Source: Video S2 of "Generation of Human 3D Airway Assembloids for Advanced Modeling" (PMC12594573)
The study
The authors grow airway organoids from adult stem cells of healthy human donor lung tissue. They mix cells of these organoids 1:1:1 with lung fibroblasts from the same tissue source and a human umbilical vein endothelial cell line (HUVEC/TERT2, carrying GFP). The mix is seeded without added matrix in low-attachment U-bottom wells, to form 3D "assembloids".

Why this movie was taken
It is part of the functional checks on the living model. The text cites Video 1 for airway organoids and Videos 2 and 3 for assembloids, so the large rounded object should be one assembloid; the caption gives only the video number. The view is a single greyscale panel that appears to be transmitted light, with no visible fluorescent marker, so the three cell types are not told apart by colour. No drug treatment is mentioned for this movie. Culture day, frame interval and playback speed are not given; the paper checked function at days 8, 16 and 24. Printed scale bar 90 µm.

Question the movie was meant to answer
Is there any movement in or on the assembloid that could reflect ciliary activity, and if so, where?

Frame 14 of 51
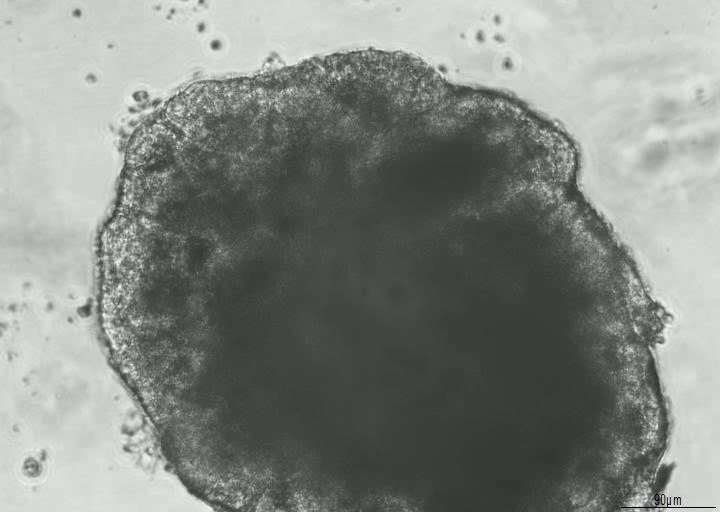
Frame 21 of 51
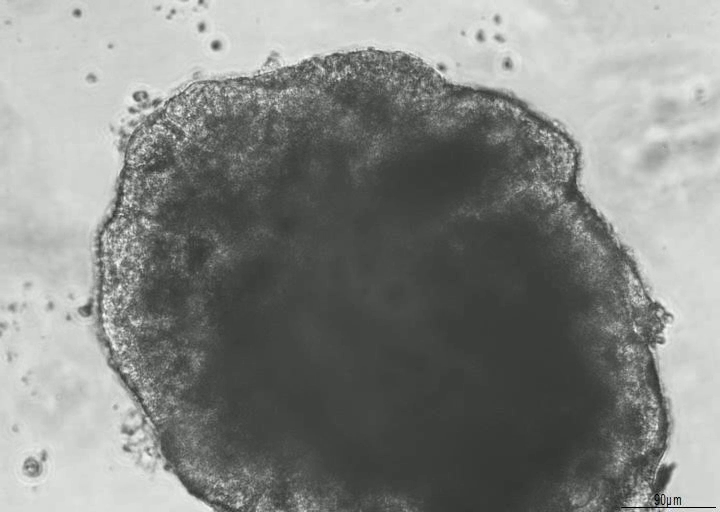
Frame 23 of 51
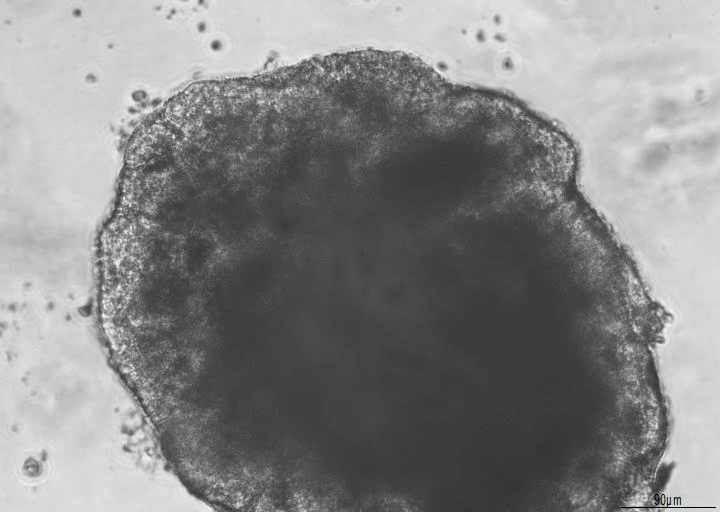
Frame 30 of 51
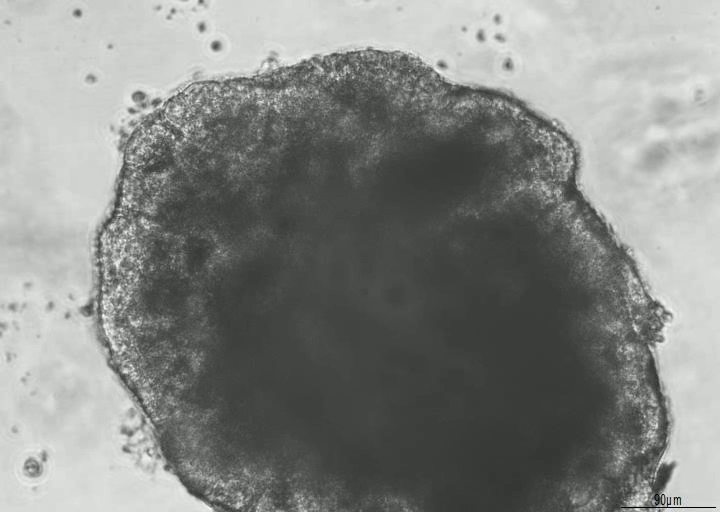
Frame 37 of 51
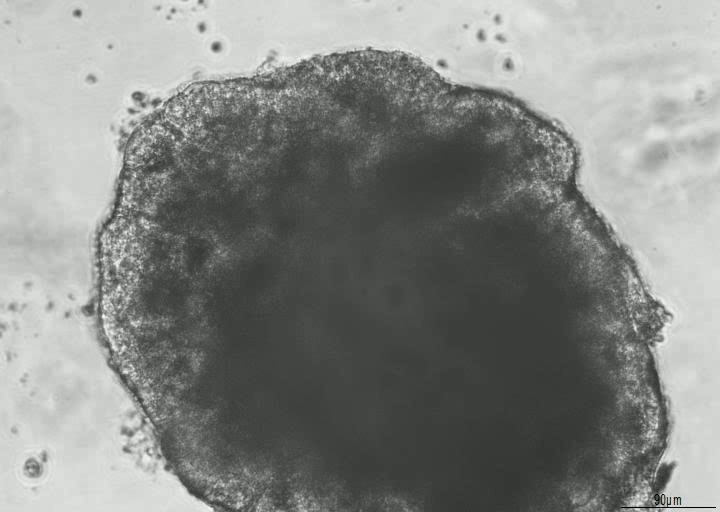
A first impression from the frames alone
One surface site sends out two particles at one speed, and the first follows a tight closed loop. Seen, from the notes' tracking: a particle appears at the border around frame 8, loops through a region only about 20 µm across at about 2 µm per frame, and returns around frames 28–30. A second leaves within a few micrometres of the same spot around frames 39–40 at the same speed, but does not curl back by frame 51. Established: a patch of beating cilia beside a wall or obstacle can drive local recirculation. Inference: a standing micro-eddy, perhaps shaped by the attached clump, is maintained by outward-facing cilia. Well-scale convection would not be expected to turn this tightly. Only two particles support this, and no cilia are resolved.

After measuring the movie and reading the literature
A speck half-loops beside an airway assembloid
Beside one spot on a lab-grown human airway tissue, one speck drifts out about 20 µm, curls round and comes back towards the surface, and a second leaves from nearly the same place without returning; a small current, possibly driven by cilia, would explain it, but cilia were not seen or tested.

The tests that would establish ciliary drive cannot be run on these files: there is no arrested or fixed assembloid, no stain at this site, no frame rate and only one focal plane. Two tests I could run did not help the original reading. Border flicker at the site is no higher than elsewhere, though that measure was not validated. And a search for the leg that would close the loop found no speck, although it detects a copy of the first speck at a quarter of its contrast.

What is seen is narrower. One dark speck appears at the lower left border at frame 6, moves out to 21 µm, curls with a radius of about 10 µm, and reaches the attached clump at frame 31. Its two ends lie 21 µm apart, so it is a half-loop. It slows to 1.3 µm per frame mid-way and speeds up to 2.6 on the way in. A second speck leaves from about 6 µm away at frames 37-38 and is still moving outward at frame 51. So 1 of 2 specks from this site turned back, and about 1 of 7 free specks in the movie. Where the two come within 6-11 µm of each other their headings differ by 8-27°, as a shared flow would give, though the second is up to 3.5 times faster near the exit. It could also be the first speck again.

This is not drift: the clump moves about 1 px or less and free cells up to 4.1 px over the movie, against 1.75 px per frame for the speck. A local flow is the best description. Cilia are inferred as its source, from scattered multiciliated cells in SEM of another assembloid and from Video S3, where one larger body leaves the surface and arcs by about 128° while far specks run the other way. The 20 µm loop itself appears in neither other movie. An open path in three dimensions explains the data as well as a standing eddy does.

The paper cites these videos for ciliated cells on both sides and reports no flow in the text and figures read. Ciliary eddies are known: coral vortices vanish when cilia are arrested, and airway simulations predict swirls at isolated clusters. What remains is one small, uncontrolled example beside an assembloid. Tracer beads at a known frame rate, in several planes, with reversible arrest of beating, would decide it.

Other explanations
1) Open streamline in 3D, seen as a half-loop in projection (about 50% as the geometry). For: ends 21 µm apart, no in-focus return, B does not turn back by f51. Against: nothing decisive. Still a local flow.
2) B is A on a second lap (about 15%). For: same profile shape, exits 6 µm apart. Against: B is about 20% fainter, takes a wider path, and the return was not detected. If true there is only one speck, not two.
3) Self-moving fragment or contaminant (about 8%). Against: smooth path, a second speck heading the same way. Not excluded.
4) Mucus strand pulling the speck (about 6%). None visible; not excluded.
5) Well-scale convection, stage or focus drift (about 4%). Against: neighbours and clump nearly still, turn radius about 10 µm.
6) Compression noise or Brownian motion (under 2%). Against: contrast 25-41 grey levels, smooth for 26 frames.

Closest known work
All opened by keyword passages only.
Nearest: PMC7200650: coral surface cilia make vortices of 200-500 µm that vanish when cilia are arrested. Same: tracer paths curling beside a ciliated surface. Differs: coral, ten times larger, many tracers, proper control.
PMC12779159: airway cilia simulations; isolated clusters give local rotational flow and swirls trap particles for a time. Predicts this kind of event.
PMC5510807: beads beside human nasal ciliated clusters in water; only straight tracks analysed.
PMC9089294: apical-out airway organoids, outer cilia beating. PMC5364668: nasal spheroids with outward cilia, some rotating. PMC11870595: brain ventricle microflow domains. PMC11714201: apical-out airway organoids. No tracer eddy in the passages read of these four.
What is left as new: a single half-loop of about 20 µm beside a human airway assembloid, not reported in the papers I read.

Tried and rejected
Closed loop: rejected as stated. One constant speed: rejected; only the averages are similar. Hidden return leg: first search failed to print, second lacked a control, third with injected copies of A shows no in-focus return, with a small unexplained excess over null windows. Border flicker: no excess at the site; not validated on known cilia, so weak either way. Drift and repeated frames: rejected. Automatic linking in S3 inflates turns (one read -282°); re-tracking gave -128°. A period of about 31 frames, given in my first draft, is dropped: it assumes that A and B are one speck.

